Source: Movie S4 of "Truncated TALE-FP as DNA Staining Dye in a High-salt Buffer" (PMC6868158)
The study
The authors make a DNA stain, tTALE-FP, by fusing a fluorescent protein to a shortened TALE DNA-binding protein. They test how it stains single DNA molecules and whether it can be used to watch enzymes act on them, alongside the common intercalating dye YOYO-1.

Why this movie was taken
It is the YOYO-1 comparison for the restriction-digestion experiments. There are no cells: purified phage lambda DNA (48.5 kb, native length about 16.3 µm) is tethered at one end to a PEG-coated coverslip by biotin-NeutrAvidin in a flow cell. The bright signal is DNA stained with YOYO-1. In this set-up tethered molecules are coiled when flow is off and stretched when it is on. EcoRI, which has five sites in lambda DNA, is introduced by flow; complete digestion should leave a 3.5 kb (about 1.2 µm) tethered piece. Single-panel, single-channel fluorescence; exposure 100 ms. Frame interval, scale and moment of enzyme arrival are not given for this file.

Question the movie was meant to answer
What happens to tethered YOYO-1-stained DNA molecules when EcoRI is introduced?

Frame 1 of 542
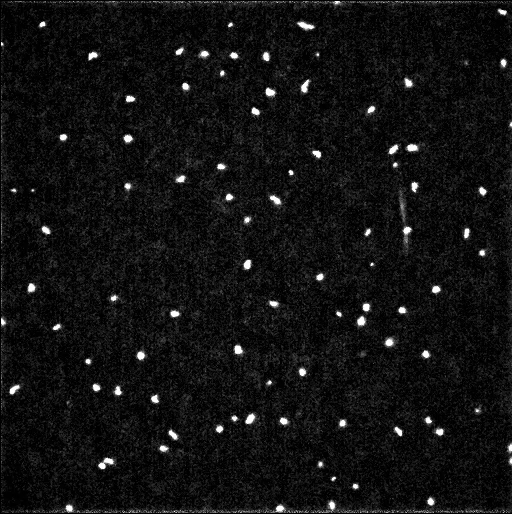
The system is purified lambda phage DNA, each 48.5 kb molecule held to a PEG-coated coverslip by a biotin-NeutrAvidin link at one end and free at the other. YOYO-1 intercalates between the base pairs and fluoresces strongly only when bound, so signal reports where DNA is; intercalation also lengthens and unwinds the helix. Without flow, thermal motion folds each polymer into a random coil about a micrometre or two across; flow drags the free end downstream and draws the molecule out. EcoRI, a homodimer that needs Mg2+, cuts both strands at GAATTC. A cut should release everything downstream of it, and digestion at all five sites should leave only a 3.5 kb stub. The test is whether the enzyme can still do this on DNA loaded with intercalator, which in other work can hinder restriction enzymes.

At present the molecules are relaxed: dozens of compact, scattered spots with no shared direction of extension indicate coils with little or no flow. Their unequal brightness probably reflects some broken DNA or several molecules tethered close together. One faint, extended streak is the exception, perhaps an untethered molecule drifting past or one partly stuck to the surface. Nothing here yet shows cutting.

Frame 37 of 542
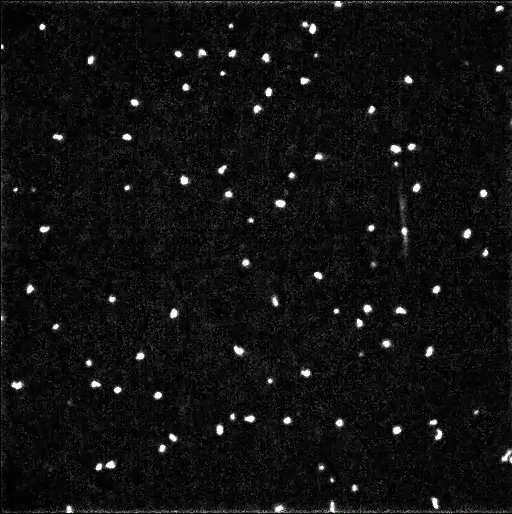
The tethered DNA is still relaxed, with each coil jostled by thermal motion around its own anchor. Spots change shape and shift slightly in unrelated directions, and one elongated spot resolves into two neighbouring lumps, either two molecules tethered close together or two dense parts of one coil. Flow would pull every molecule the same way, so there is still no sign of appreciable drag. This motion appears only in the later part of the interval; the opening images match down to their noise, so they are probably a repeated still rather than DNA at rest.

The streak keeps its place and direction, which rules out the drifting molecule suggested earlier: it is probably DNA held to the surface at more than one point, which prevents recoiling.

Nearly all the coils remain at their anchors. A cut fragment could diffuse away even without flow, leaving a dimmer spot, but no widespread dimming or loss points to digestion yet.

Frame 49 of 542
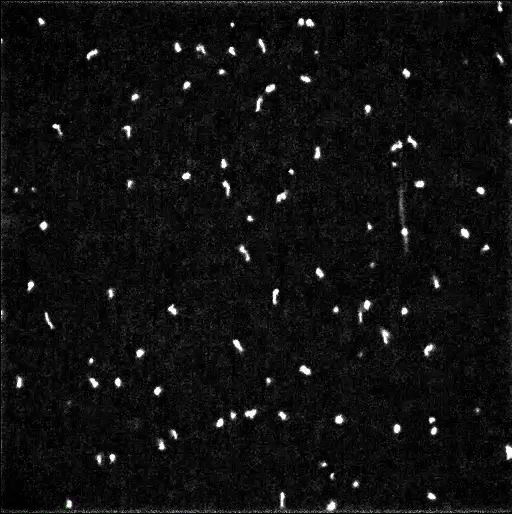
Flow is probably starting: drag on the free ends is beginning to pull the tethered DNA out of its coils. Many compact spots have become short, often bent rods, mostly in the latest part of the interval, and their centres shift the same way, roughly along the streak's axis. Thermal motion alone would not give a shared displacement. The streak's bright spot and several faint spots stay put, so the field itself has not drifted; those faint spots may be very short or stuck DNA.

The pull is still weak. Rod angles vary and some molecules remain compact, so thermal forces still compete with drag, and all rods are much shorter than the streak. That shared axis suggests the streak was stretched by earlier flow and then stuck.

The same molecules can be followed throughout, apart from those crossing the field's edge, with no clear release of fragments. Flow could be bringing EcoRI, but its arrival cannot be seen here.

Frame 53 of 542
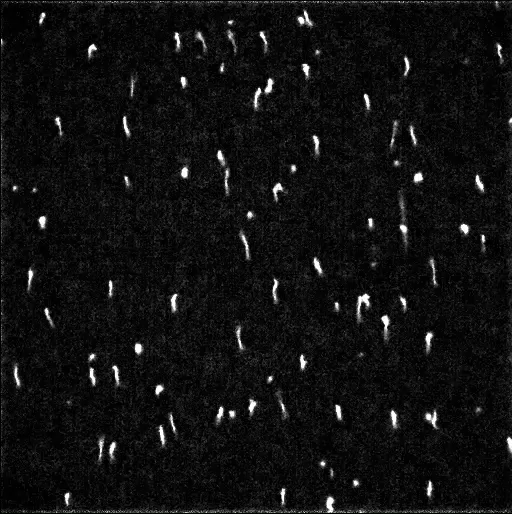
Drag is now clearly overcoming thermal recoil, and most tethered molecules are uncoiling along the streak's axis. Compact coils have become rods that mostly share one direction, many with one end near the original spot while the rest reaches the same way, as expected if the anchor is upstream. Several rods have a thin, dim stem ending in a bright downstream head. In a tethered polymer, tension is greatest at the anchor, which bears the drag on the whole chain, so the anchor end straightens first while the free end remains coiled.

Extension is still partial: most rods are under half the streak's length, a few are hooked, and some bright coils have barely opened. The smallest spots hardly respond, supporting short or stuck DNA.

The thinner rods look dimmer because the same YOYO-1 is spread over more length, so this is not evidence of DNA loss. No fragment is seen leaving, and cutting is not yet evident. The change appears in one step after identical images, so its speed cannot be judged.

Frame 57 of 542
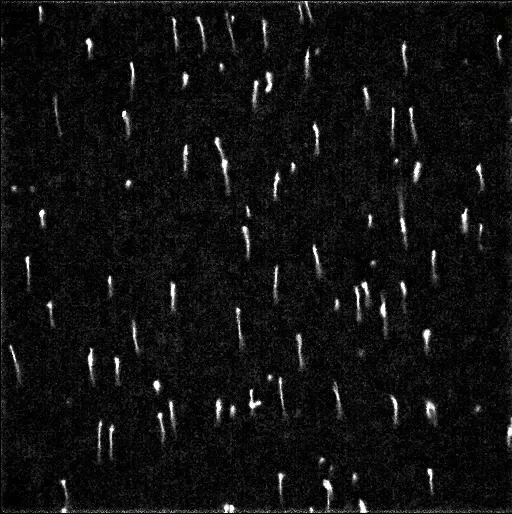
Drag on the tethered DNA is growing, and each molecule is uncoiling further from its anchor. In rod after rod one end holds its place while the other advances downstream, now directly supporting the inferred anchor and free ends. The best-stretched rods have passed half the streak's length. Many keep a thin, dim anchored stretch and a brighter leading end, where slack chain has yet to pay out. Some bright coils that had barely responded are now rods, whereas others remain compact; their starting coil shapes may explain some of this delay.

The streak needs a correction: its bright spot has lengthened along the flow, so part of it is mobile, perhaps a separate tethered molecule overlapping stuck DNA.

Digestion is still not evident. Rods are mostly lengthening, and no fragment visibly leaves. One short rod has become a spot, but recoil explains that as well as a cut. The change again arrives in one step after repeated images.

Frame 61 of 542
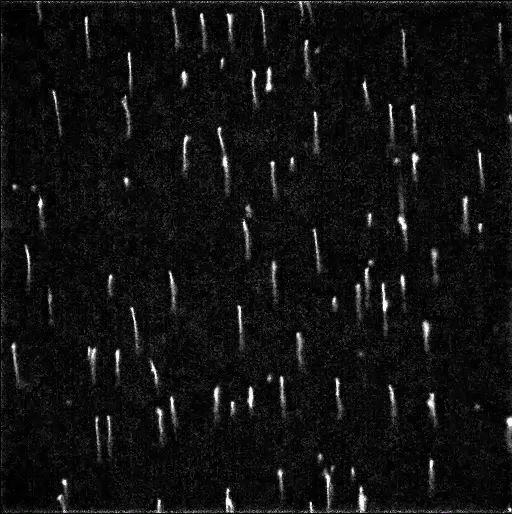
Drag is now carrying the tethered DNA toward a common extension: molecules that had lagged lengthen most, while those already well drawn out gain little. That is expected as entropic slack runs out and the chain stiffens, though I can't separate this from flow simply levelling off. Anchored ends stay put as free ends advance. One bright coil that had resisted has opened into a rod and a bent molecule has straightened, so at least some delay came from coil shape. The smallest spots still barely respond.

In the streak, the bright part has advanced from a fixed upstream end over the dim stretch, favouring a separate tethered molecule overlapping it. The streak is therefore a poor full-length yardstick, as my earlier comparisons assumed. Two other unusually long rods with bright middles are probably overlapping pairs too.

Nearly every molecule persists and most are longer, the opposite of digestion. One thin rod now shows a compact bright head and very faint stem, but without a departing fragment that is not a cut.

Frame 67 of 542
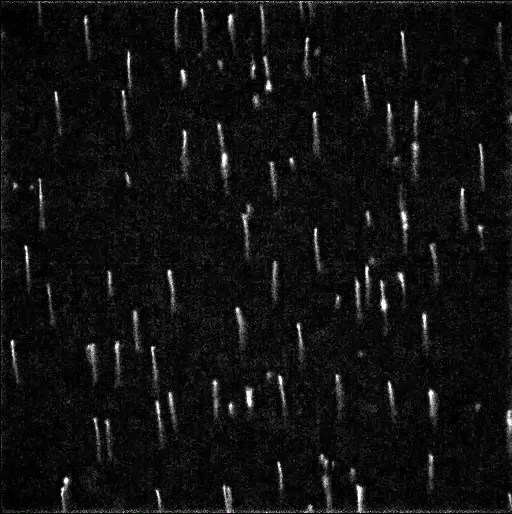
Drag is still drawing out the lagging DNA, but one molecule has probably just been cut, the first candidate in this movie. Near the upstream end of the bright-headed pair in the upper centre, a continuous stretched rod has become two separate pieces. One is a compact blob near its anchor; the other is a short piece lying farther downstream than the old free end. That is what a double-strand break should do: the anchored remnant loses drag and recoils, while the freed part moves off with the flow. EcoRI could be responsible, but illuminated YOYO-1 can also break DNA through photodamage, as other work shows, and one event can't distinguish them.

Elsewhere nearly all molecules remain, and several coiled heads have opened to lengths close to their neighbours', supporting coil shape as the cause of their delay. A few small spots have dimmed, which alone doesn't show cutting. General digestion has not begun.

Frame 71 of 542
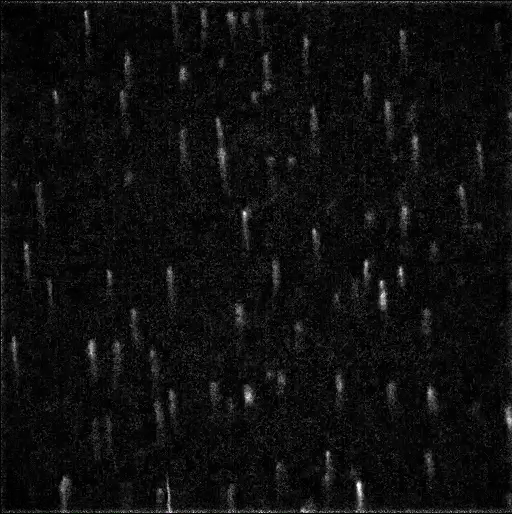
The field probably slipped out of focus here, so the abrupt fading of the stretched DNA shouldn't be read as digestion. In one step, rods and even compact spots become dimmer and wider, whereas cutting would shorten molecules individually. A pressure change from incoming solution could shift focus. Its salt and Mg2+ might also loosen YOYO-1, but dye loss alone wouldn't broaden the DNA.

Flow persists: many molecules remain drawn out along the same axis. The anchored ends fade and widen most, while the free ends stay clearer, so many molecules look reduced to a short patch. That pattern suggests that focus has moved off the surface into the solution, toward which the free ends probably tilt. One very sharp line appears beside a still-present anchored molecule at the upstream edge, probably loose DNA entering at that depth.

The earlier candidate cut now looks stronger: the blob at its anchor stays in place while the separated downstream piece has gone, as expected for a freed end. What broke the molecule, enzyme or light, is still unknown.

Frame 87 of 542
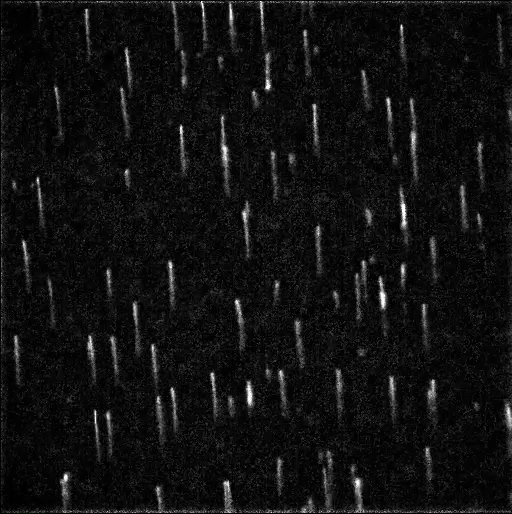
The tethered DNA has come through the dim spell almost entirely intact, so the fading was not digestion. The whole field sank almost into the noise, then nearly every molecule reappeared sharp at its own anchor. Cut DNA could not regrow, and fading and sharpening this uniform fits a lost and regained focus.

Flow is now drawing most molecules to a similar length, as expected when intact chains of the same size feel the same drag. Several of the short patches left at frame 71 are full rods again, ruling out cutting for those. Short spots remain, probably DNA already broken or stuck.

While the surface was blurred, the sharp line advanced along the flow axis by two to three stretched lengths per new image, from the anchored-end side toward the free-end side, then vanished. That is loose DNA carried downstream at another depth, and it confirms the flow direction.

One central rod has probably been cut: it returns at about 45% of a full length with its anchored end in place and its free half gone. An EcoRI site lies at about that distance from the tether, but YOYO-1 photocleavage could also do this. Widespread digestion is still not evident.

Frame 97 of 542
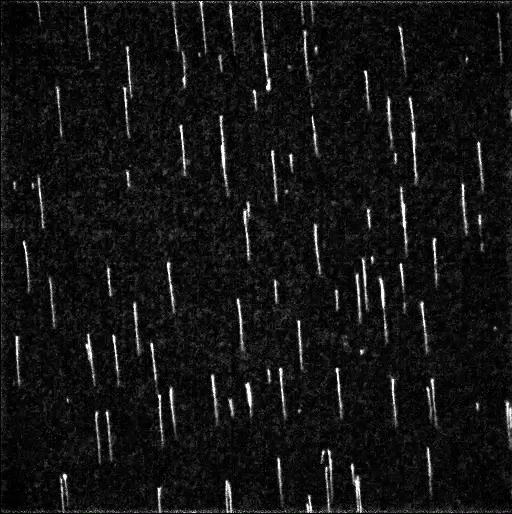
The tethered DNA is now held at a nearly steady extension, with drag on each chain balanced by its entropic pull back toward a coil. Most molecules have become thin, straight rods of similar length, with upstream ends still at their anchors. Most of the change comes as the surface returns to sharper focus, so the brighter, narrower rods don't mean more bound YOYO-1.

Several thick rods now resolve into two side-by-side molecules, supporting close tethering as one source of unequal brightness. A bright-centred rod has evened out, and a neighbour that seemed half-length is again nearly full, so its missing end was not cut off.

One upper-central rod shows a real break: its anchored part stays, and a detached piece lies just downstream beyond a gap. The remnant keeps about three quarters of its length, more than the roughly 56% that EcoRI's farthest site from the tether should leave, so photocleavage of YOYO-1-stained DNA is the likelier cause. In other work, illuminated YOYO-1 breaks DNA this way [PMC4705684, PMC12455114].

Short pieces persist, but were already short and mostly remain well above the roughly 7% expected for the final EcoRI stub. Widespread digestion is still absent; whether enzyme has arrived is unknown.

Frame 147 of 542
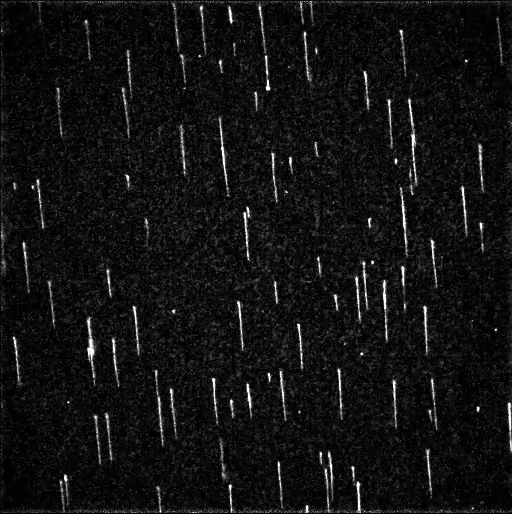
EcoRI is probably now cutting the tethered DNA: this is the first break-up involving several molecules close together in time. Little happens for most of the interval, apart from one chain near the upper left that drops to about three quarters with a bright head, so its end may have broken off or folded back. Then several near-full-length molecules shorten abruptly near the end. One left of centre shrinks to a spot about the size expected of the 3.5 kb stub. Others keep roughly a quarter to two fifths of their length, as cutting at only some of the five sites, about 7, 19, 35, 46 and 56% of the way from the tether, would leave. Faint or blurred pieces appear at new places, and a bright clump lies over one tethered molecule; these are probably freed fragments, one perhaps snagged.

Every clear remnant keeps its anchored end, the end where its coil sat before flow began, so DNA is being lost from the free end as a cut requires.

About nine in ten of the isolated full-length molecules still hold their length, so digestion is partial and unsynchronised. YOYO-1 photodamage could also break DNA, but would favour no particular remnant length.

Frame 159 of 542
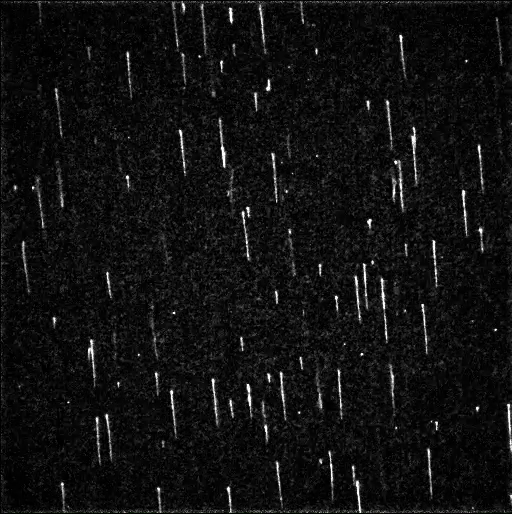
EcoRI is now clearly digesting the tethered DNA, and several molecules are being cut more than once. Two neighbours left of centre first drop to roughly a quarter and a half of full length, then to spots at the same anchored ends. Such stepwise loss is what successive cuts at different sites on one chain would produce, each releasing everything beyond the cut.

One central molecule shows the break itself: its anchored quarter stays behind while a fainter piece lies just downstream of the gap, then is gone. Other blurred segments are probably freed fragments carried past out of focus, and the bright clump has left its host molecule still extended.

More than half of the isolated molecules remain near full length, so YOYO-1 does not prevent cutting, though whether it slows it can't be judged here. Many remnants share a length of about a quarter, and that together with the sudden onset favours EcoRI over random photodamage.

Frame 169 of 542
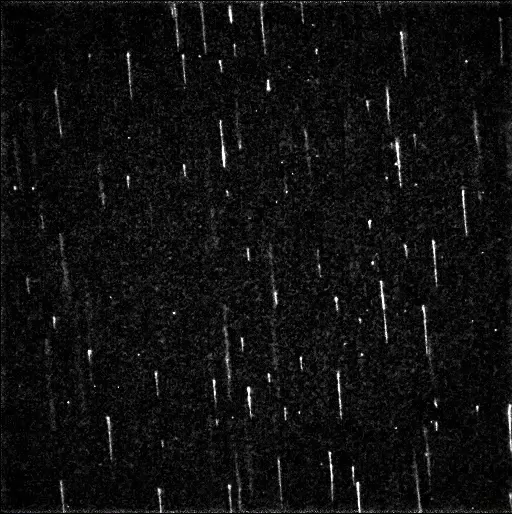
EcoRI is now breaking down much of the tethered DNA population in bursts: many molecules that were near full length have shortened to about a quarter, as cutting at only some of the inner sites would leave, or to spots compatible with the 3.5 kb stub. The remnants keep the anchored end. Several pieces already about a quarter to half length have also dropped to spots, so repeated cutting of one chain continues. A molecule low in the centre shows a fresh break, with a spot at its anchor and a roughly half-length piece just beyond a gap.

Freed DNA is now plentiful. Many faint streaks lie along the flow, some longer than an intact molecule, probably because moving fragments smear during the exposure. Two sharp rods right of centre have shifted bodily toward the free-end side, perhaps released and snagged again.

A substantial minority remain near full length, so digestion is still incomplete. Changes arrive in two steps between repeated images, so cutting rate can't be measured, and some YOYO-1 photocleavage can't be excluded.

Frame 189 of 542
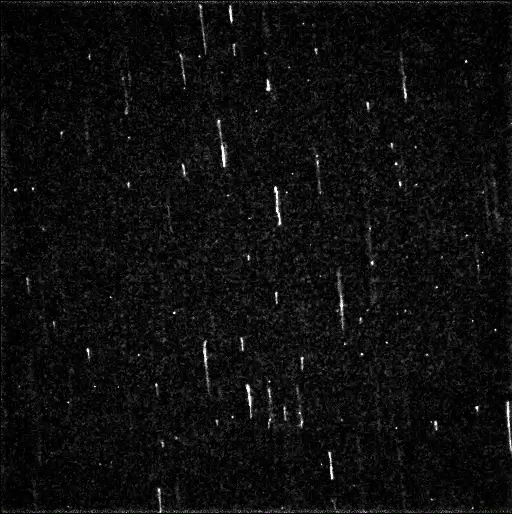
EcoRI is now taking the digestion close to its end point: most molecules that were near full length have become spots at their anchored ends, compatible with the 3.5 kb stub. One right-of-centre molecule shows the route, falling from full length to about half, then a quarter, then a spot, always keeping the same anchor. That is how successive cuts progressively nearer the tether should shorten one chain. Several quarter-length remnants have also shrunk. The convergence of so many chains on small remnants strengthens the case for EcoRI over random YOYO-1 photobreakage, though optical blur prevents exact sizing.

Freed DNA is still passing: streaks and a few sharp rods appear where no molecule was anchored, most not persisting, so they shouldn't be counted as undigested.

One long rod near the bottom separates into a spot at its anchor and a short piece farther downstream. They are two neighbours that had overlapped: the downstream piece starts at a coil of its own seen before flow, and only the other has been cut to a stub. That piece and a few other long molecules and partial remnants persist, so digestion is extensive but incomplete.

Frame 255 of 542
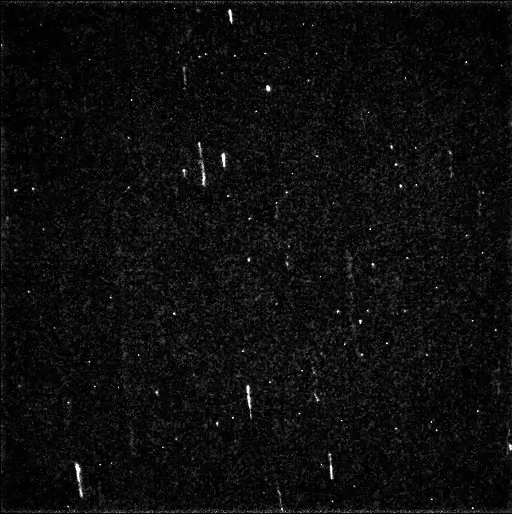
EcoRI digestion is nearing its end: nearly every tethered chain is now a point-like stub, and only a handful of longer pieces are left. Spots remain at 31 of 34 isolated anchors checked, as expected if a short tethered end survives. Two late molecules show the last cuts. One upper-central chain drops abruptly to about a third of its length and then nearly holds there, and a long one at the edge of the field later collapses to a spot. Both keep the anchored end. Several short remnants also shrink to points. Recoil from stopped flow is unlikely, because the surviving rods stay straight and aligned.

Other rods vanish without leaving a clear stub, or appear once and are gone by the next view, so they are probably freed DNA carried past. The two new bright rods may be the same.

The separately tethered piece near the bottom has hardly changed. It and the few other lasting remnants could be stuck, have sites not yet cut, or lack reachable sites. YOYO-1 bleaching may add to the dimming, but not to the stepwise shortening.

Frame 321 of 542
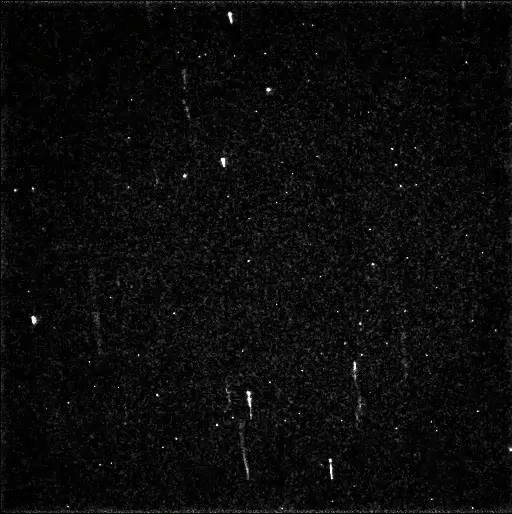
EcoRI digestion has reached a plateau: the tethered population now consists of stubs and a few partial remnants, with no clear new stepwise cut. Both bright rods flagged earlier are gone at the next view and leave no stub, so they were freed DNA. Other faint streaks also appear where nothing was anchored and vanish, so flow is still clearing fragments.

The four lasting bright remnants have shortened slightly and gradually at their free ends, and most end in a compact bright head. A small shared retraction suits weaker drag and partial recoil better than cutting. The piece near the bottom takes part too, so it is a flexible chain held by its own tether. Why EcoRI spares these remnants is unclear; blocked or inaccessible sites are possible.

A bright clump has lodged near one side, probably snagged, coiled DNA. Most anchors where a full-length chain was seen still carry a tiny spot, which supports tethered stubs, although their 3.5 kb size can't be resolved and points away from any anchor may be stuck dye or camera pixels.

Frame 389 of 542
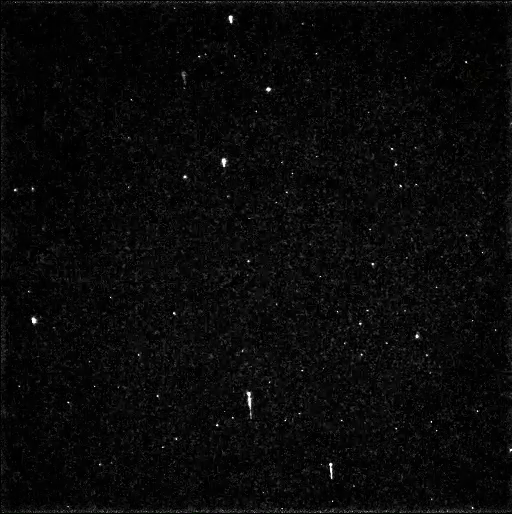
EcoRI digestion stays at its plateau: the tethered DNA shows no new stepwise cut, and the supply of freed fragments is running out. The long streaks seen last time are mostly gone, only occasional ones pass afterwards, and almost none are left by the end, as expected once few long chains remain to be cut and flow has cleared most of the products.

Two of the lasting remnants have again shortened slightly at their free ends, gradually and with a compact head, while the longest has barely changed. Weaker drag alone should relax them all, so slow loss of YOYO-1, which would shorten the helix, may contribute, though neither can be tested here.

A new bright point lodges right of centre and stays, probably a snagged, coiled fragment rather than a stub, since no long molecule collapsed there. One upper streak I counted as passing has partly persisted in place as a short, dim piece, so it was at least partly caught on the surface.

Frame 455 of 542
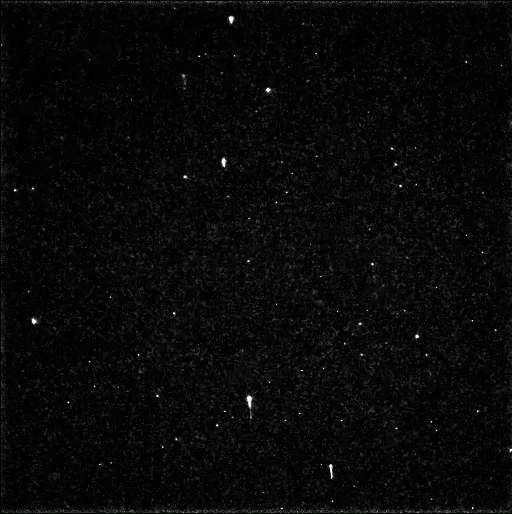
EcoRI digestion has effectively stopped as far as this movie can show: no tethered remnant shortens abruptly, and no freed fragment clearly passes, so the supply of releasable DNA is nearly spent. Enzyme may still be present, but few visible chains remain for it to cut.

The remaining change is slow recoil. The longest remnant, below centre, keeps its anchored end while its free end creeps back in small steps, and its head becomes broader and brighter above a thin stem. A cut would remove that DNA; here it seems to gather at the free end, where tension is lowest. The remnant near the top also becomes a little more compact, while the one near the bottom changes only slightly. My last note used the longest chain's stability against weaker drag; its retraction now makes weakening flow more plausible, though loss of YOYO-1 could still contribute.

The snagged piece in the upper part stays caught but is fainter, as bleaching or dye loss could explain.

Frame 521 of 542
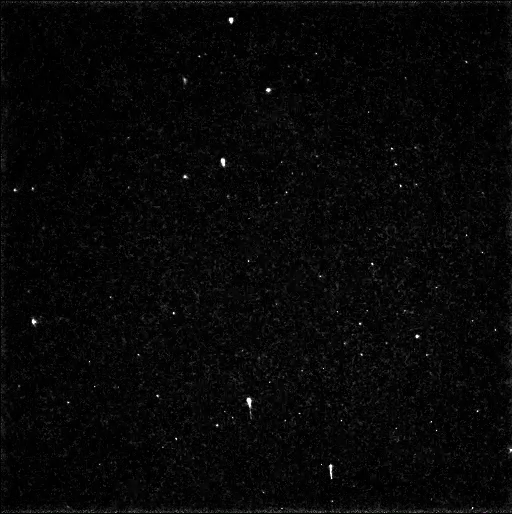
The EcoRI digestion stays at its end point: no tethered remnant loses a piece abruptly. One faint, short-lived streak near an edge may be a last fragment washing past.

The surviving DNA continues only its slow recoil. The longest remnant keeps its anchored end and dim stem while its bright head draws back slightly, and the one near the top hardly compacts further. The remnant near the bottom hardly changes. The remnants that are still long keep their alignment, so some flow probably persists. The snagged upper piece has shrunk toward a dim spot, perhaps as it loses dye or partly lets go.

Several of the tiniest points look fainter, as bleaching or loss of YOYO-1 would cause. Most anchors of former full-length chains still carry a spot (29 of 34 checked), which fits short tethered ends without proving that they are 3.5 kb.

Overall, YOYO-1-stained lambda DNA was cut extensively and stepwise. Without a no-enzyme control here, I can't say how much photocleavage contributed.

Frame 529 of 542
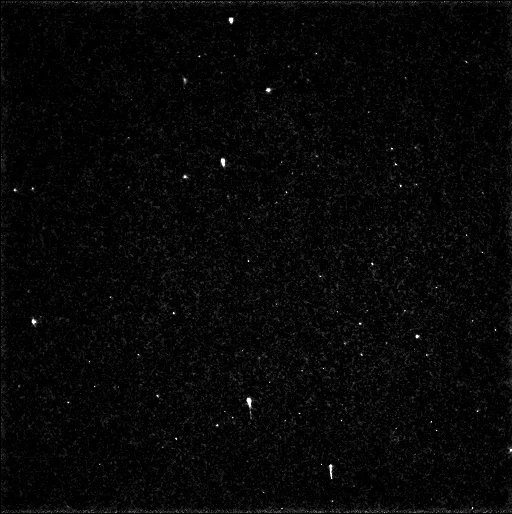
The system did not visibly change: the EcoRI-digested DNA stays at its end point. No tethered remnant shortens abruptly, and no freed fragment clearly passes. The longest remnant keeps its dim anchored stem and bright coiled head, and the ones near the top and bottom hold their lengths. Drag and entropic recoil are therefore balanced over this short interval. The slow retraction noted earlier is too gradual to show here, so this neither supports nor rules out weakening flow or YOYO-1 loss. The snagged upper piece also stays caught.

A few of the faintest points brighten or dim about as much as the background noise, so I should be more cautious about reading the fading of the tiniest points in my last note as dye loss.

The persistence of the remaining longer pieces still fits blocked or inaccessible sites, but EcoRI that is no longer active or present would look the same.

